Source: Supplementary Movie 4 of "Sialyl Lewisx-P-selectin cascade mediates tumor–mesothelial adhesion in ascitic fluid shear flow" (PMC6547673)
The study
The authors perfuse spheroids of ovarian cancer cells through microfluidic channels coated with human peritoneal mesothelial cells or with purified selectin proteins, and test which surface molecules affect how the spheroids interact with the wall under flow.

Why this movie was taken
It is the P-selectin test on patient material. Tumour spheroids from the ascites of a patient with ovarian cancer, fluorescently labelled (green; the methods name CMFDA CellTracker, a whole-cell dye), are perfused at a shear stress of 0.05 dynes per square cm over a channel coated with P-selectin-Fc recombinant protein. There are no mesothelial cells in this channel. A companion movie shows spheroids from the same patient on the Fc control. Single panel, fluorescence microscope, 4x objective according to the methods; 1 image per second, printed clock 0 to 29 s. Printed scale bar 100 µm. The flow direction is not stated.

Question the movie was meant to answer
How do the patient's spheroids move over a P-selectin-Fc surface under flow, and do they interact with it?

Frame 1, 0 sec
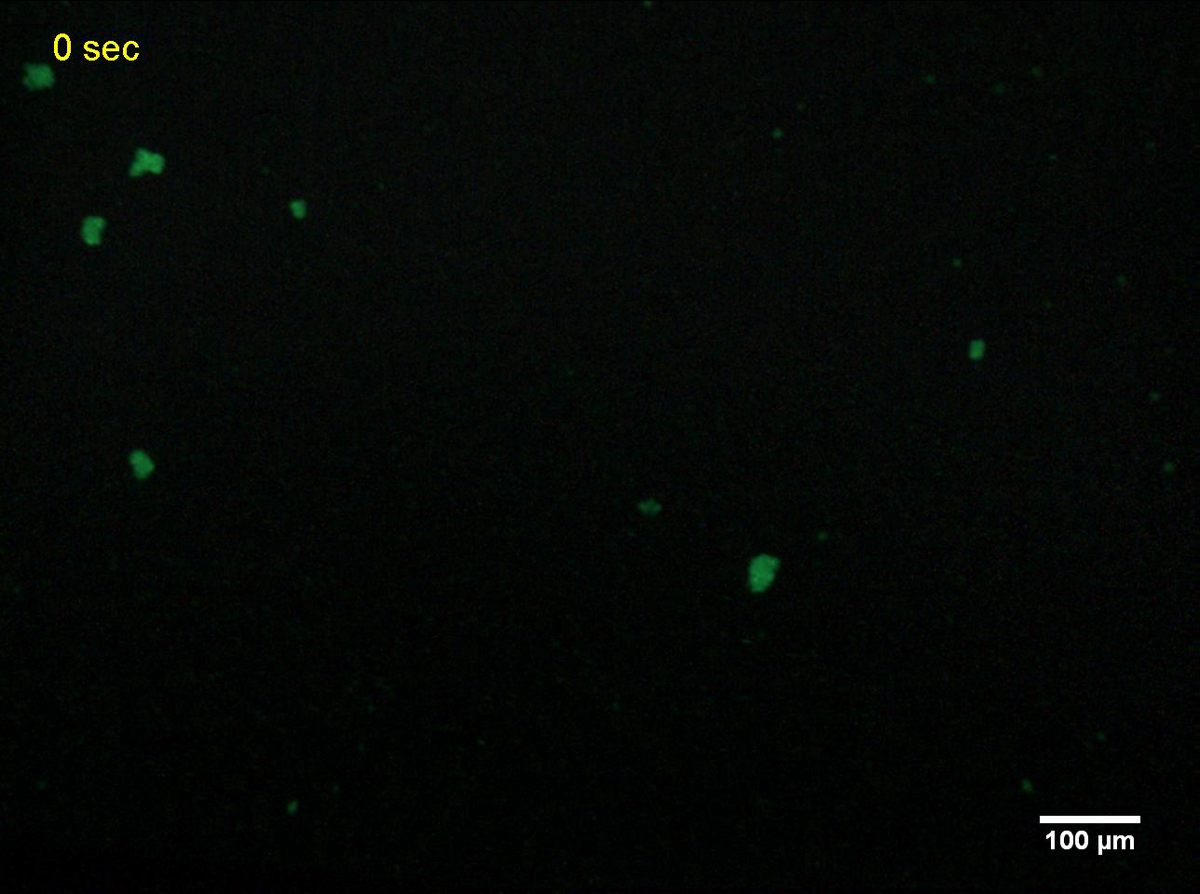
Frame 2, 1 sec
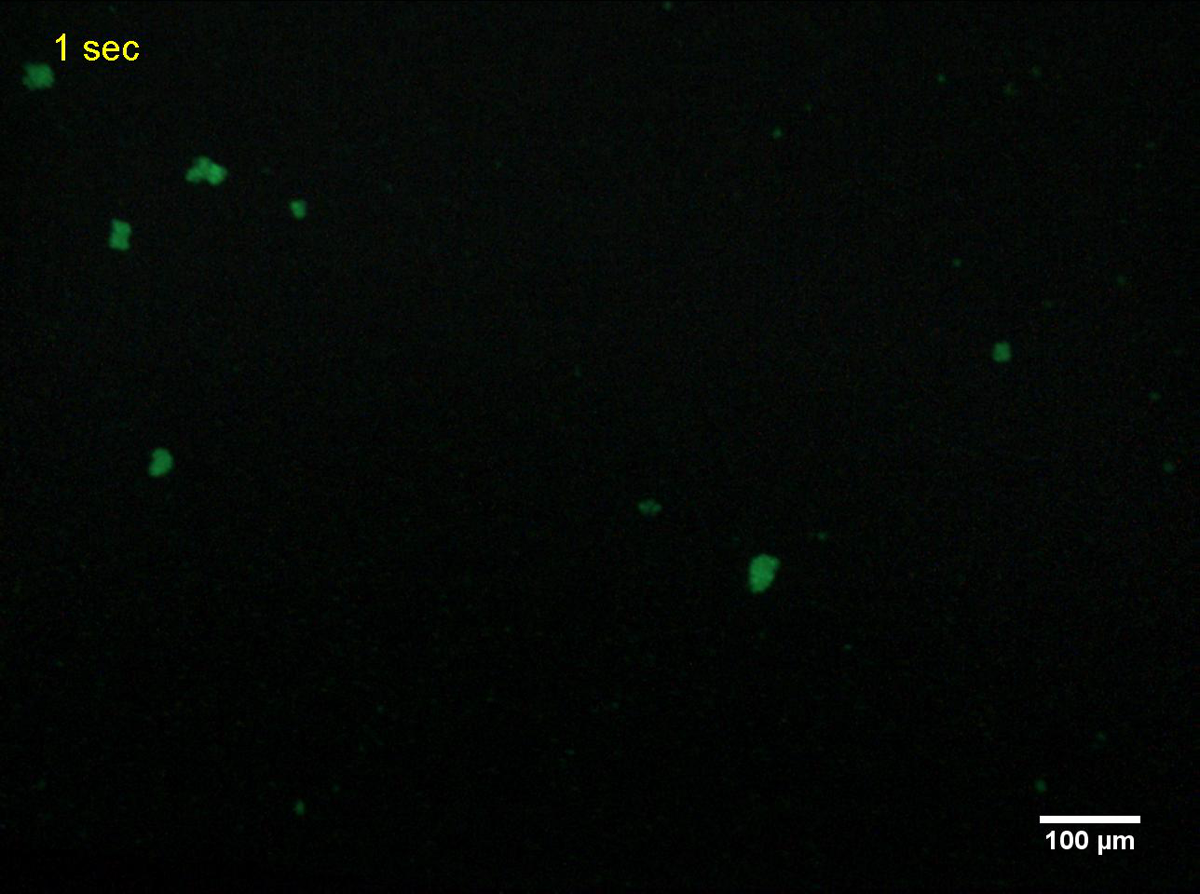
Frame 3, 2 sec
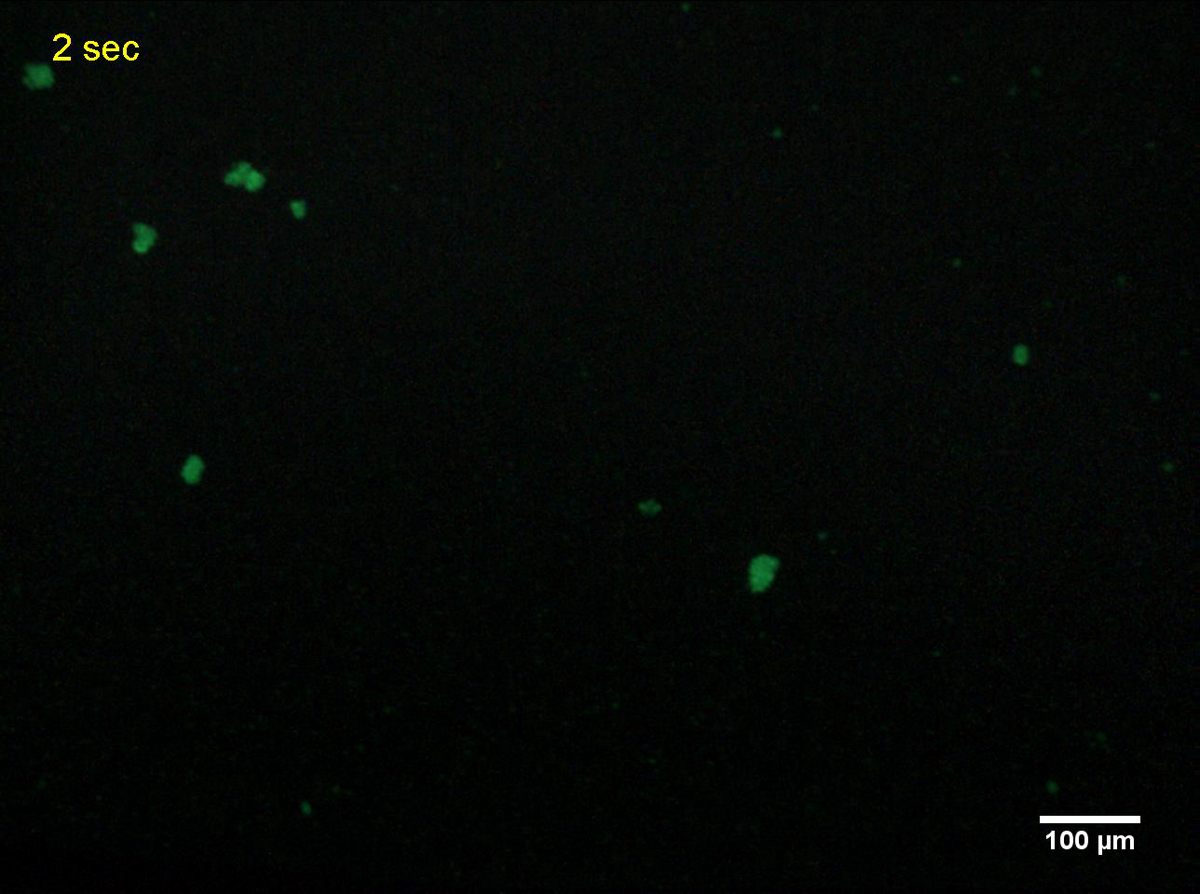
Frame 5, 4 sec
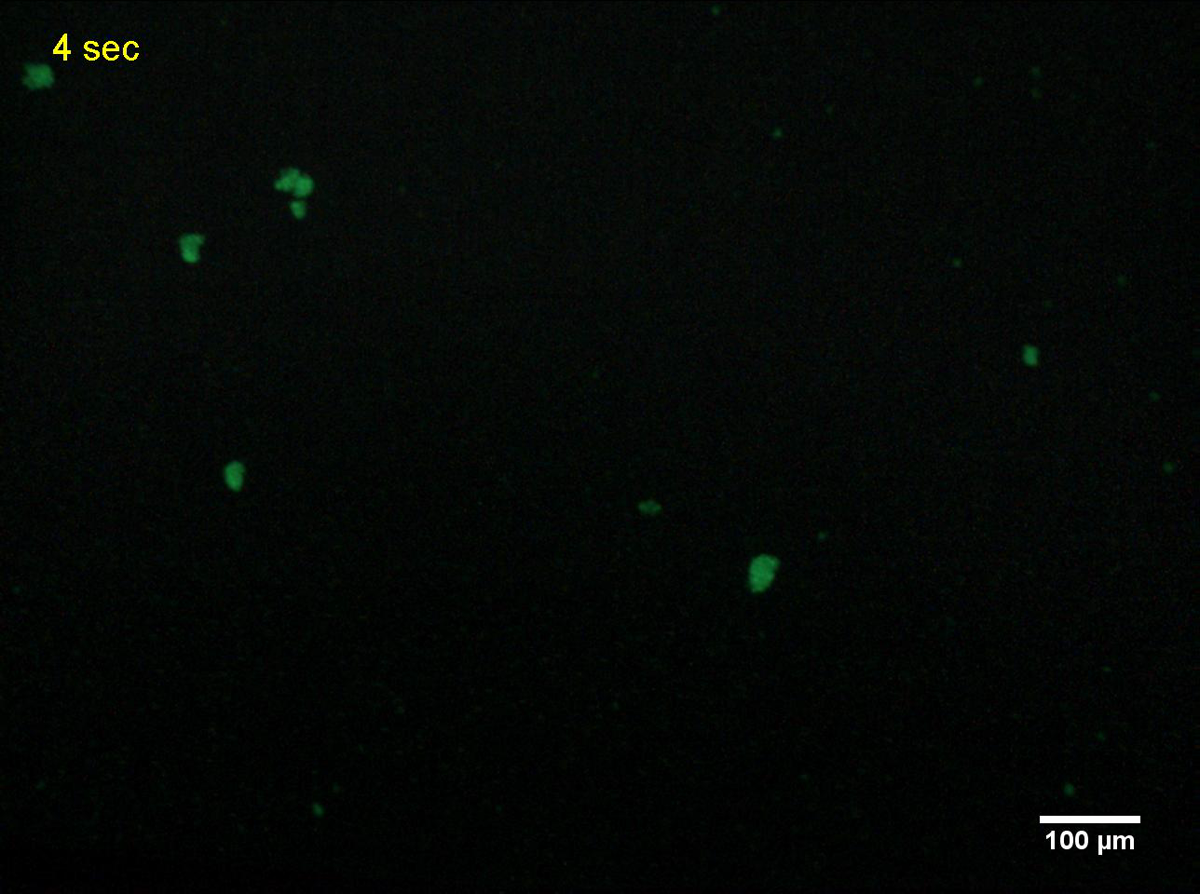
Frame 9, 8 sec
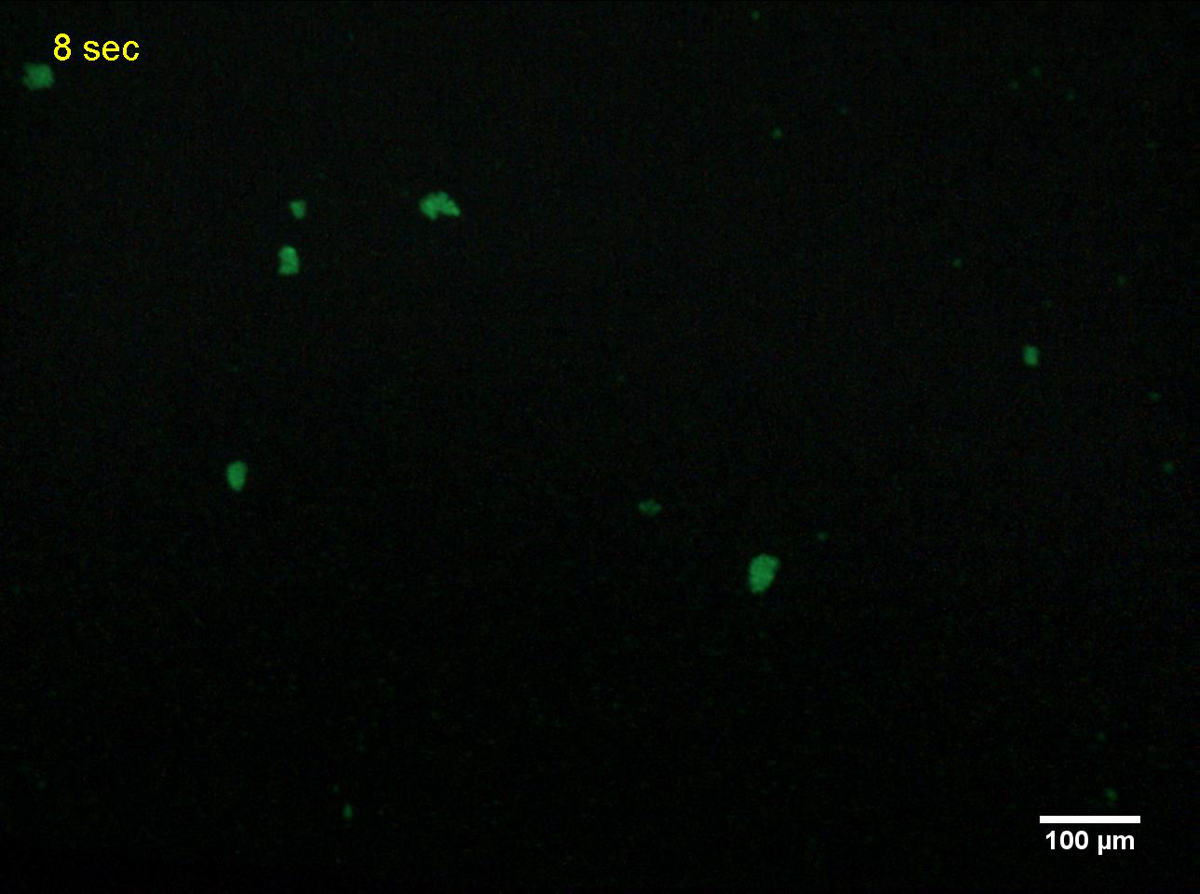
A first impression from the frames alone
Speed follows posture: slow when lying along the flow, fast just after standing up or turning across it, as in wall pole-vaulting. Seen: speed rises and falls in cycles of about 6-8 s. Minima are about 19 µm/s near 5 s and 14 µm/s at 11 s, then arrest at 18-19 s. Peaks are about 60 µm/s at 0-1 s, 49 at 7-8 s and 53 at 13-14 s. The two later peaks follow a compact (7 s) or narrow, upright (13 s) outline. The slow runs at 2-5 s and 9-11 s show a broad outline stretched along the flow. The notes read each slowdown as possible braking by bonds and found no steady link with turning. Known: elongated particles near a wall tip end over end, which lifts their centre into faster fluid. Inference: much of the stop-and-go may come from this tumbling orbit, with one flat phase per cycle giving the best chance of capture. The fit is imperfect: at 16-18 s the cluster is upright at 37-38 µm/s, and it is still steep when braking starts.

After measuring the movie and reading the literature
Tumbling cell clusters change speed as they turn
One irregular clump of tumour cells drifting along a P-selectin-coated wall was fastest just after its outline was smallest, as if standing on end, and slowest when its outline was broad, and a weaker form of this link appeared in five of seven clumps from the same patient on a control surface without selectin.

A patient-derived three-lobed cluster crosses a P-selectin-Fc surface in surges before it stops. Speed runs from about 60 to 20, up to 49, down to 14, up to 53, then arrest at 18 s, as the reader said. The reader's measure, streamwise width, is only weakly related to speed (rho -0.37 at mid-step, p 0.11). Projected area at the start of each step is strongly related (rho -0.86, 0 of 3000 surrogates) and survives most thresholds. I chose area after looking, and this is one cluster; the other two movers have the same sign but are not significant alone.

What cannot be tested here is the mechanism: height above the wall was not imaged, and 1 Hz may miss turns.

The best independent test is the Fc control from the same patient, where the paper reports no adhesion. Large shared surges there probably reflect frame timing or pump pulses. After dividing them out, 7 of 7 clusters are negative and 5 of 7 significant, mean rho -0.46. Pairing one cluster's speed with another's area gives +0.05, so shared frame effects do not explain it. Without the division the mean is only -0.27. One Fc cluster lying broad slowed to a third of its median speed. Stop-and-go of this depth therefore does not need selectin. Movie 1 does not repeat the link convincingly (2 of 10) and Movie 2 does not repeat it at all (1 of 4 negative).

The natural reading, inferred, is wall tumbling: a body that stands up reaches faster fluid. The lobes swap sides through 7 s, and bigger objects on Fc move faster. Two numbers fit poorly: surges are faster than the size trend predicts, and the cycle is slower than free rotation at the stated shear. Bonds may lengthen flat phases, and the final arrest fits the paper's P-selectin binding. Just before braking the area is among the largest, so the cluster is probably flat; it then pivots in place. That is one event, not a rule.

I found no report of this in the paper's passages and figures read. Pole-vaulting near walls is known for rods (PMC5869621), and a neutrophil model already ties P-selectin capture to side contact (PMC4474963). What is left as new is a measured posture-speed link in clusters from one patient. Its practical weight is modest: tumbling could add slow phases to what is scored as rolling. A side view or faster imaging over many clusters would test it.

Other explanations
1. Intermittent P-selectin bonds alone cause the slow phases: 0.15. For: P-selectin surface, the cluster does arrest, and its cycle is slower than free rotation. Against: the same sign in 7 of 7 Fc clusters and one equally deep slowdown there. A mixed account, bonds prolonging flat phases, is not excluded; the data have no power to compare P-selectin with Fc (3 clusters against 7).

2. Uneven frame intervals or pump pulses: 0.03 for the main cluster. Strong on Fc (about 20 movers surge together at steps 0, 4, 17, 23; median pairwise rho 0.52), small in the main movie (common factor 0.81-1.24; CV 0.36 to 0.32 after division). The swapped-partner control shows shared frame effects do not create the Fc link.

3. Segmentation, focus, blur or centroid shift: 0.05. Blur would lengthen fast objects, the opposite sign; the weighted and geometric centroids agree. Total light does covary with speed, so part of the area signal may be optical.

4. Chance in one short track, with area chosen after width: 0.07. Surrogates and Fc argue against; movies 1 and 2 do not help.

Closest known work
PMC5869621 (opened by passages) is the nearest for mechanism: simulated rods near a wall; it states that a rod in shear near a wall shows pole-vault rotation lifting its centre, citing Stover and Cohen 1990, Holm and Soderberg 2007, Kaya and Koser 2009 (originals not opened). Same: the proposed motion. Differs: rigid rods, no tumour clusters, no posture-speed series.

PMC4474963 (opened by passages) is the nearest for biology: simulated neutrophils with a pseudopod on P-selectin; side contact gives more area and bonds than tip contact; preferred adhesion pose is pseudopod upstream, body downstream. Same: posture of a non-spherical cell affects selectin capture. Differs: single cell, model, no speed cycle; in our single arrest the bulky lobe ends upstream.

PMC7463917 (opened by passages): review of selectins in ovarian cancer; nothing on posture in the passages read.

PMC4928115 and PMC8767062: listings only; tether-break microjumps, and red-cell flip-flop.

What is left as new: the measured area-speed link in patient tumour clusters, including on a surface without selectin. The mechanism is not new.

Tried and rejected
Cross-stream spread on Fc: mean rho -0.03. Mid-step streamwise width in the main cluster: not significant. Periodic tumbling of the two-lobed cluster: autocorrelation too weak, possibly aliased at 1 Hz. Timing or pump pulses as the cause in the main movie. Movie 1, first counted as a weak repeat, is withdrawn: 2 of 10 clusters significant, two clearly positive (0.21, 0.46), raw mean -0.04. Movie 2: mid-step width +0.45 and area +0.41, the opposite sign, on four short tracks. One script returned nothing and was rerun lighter.

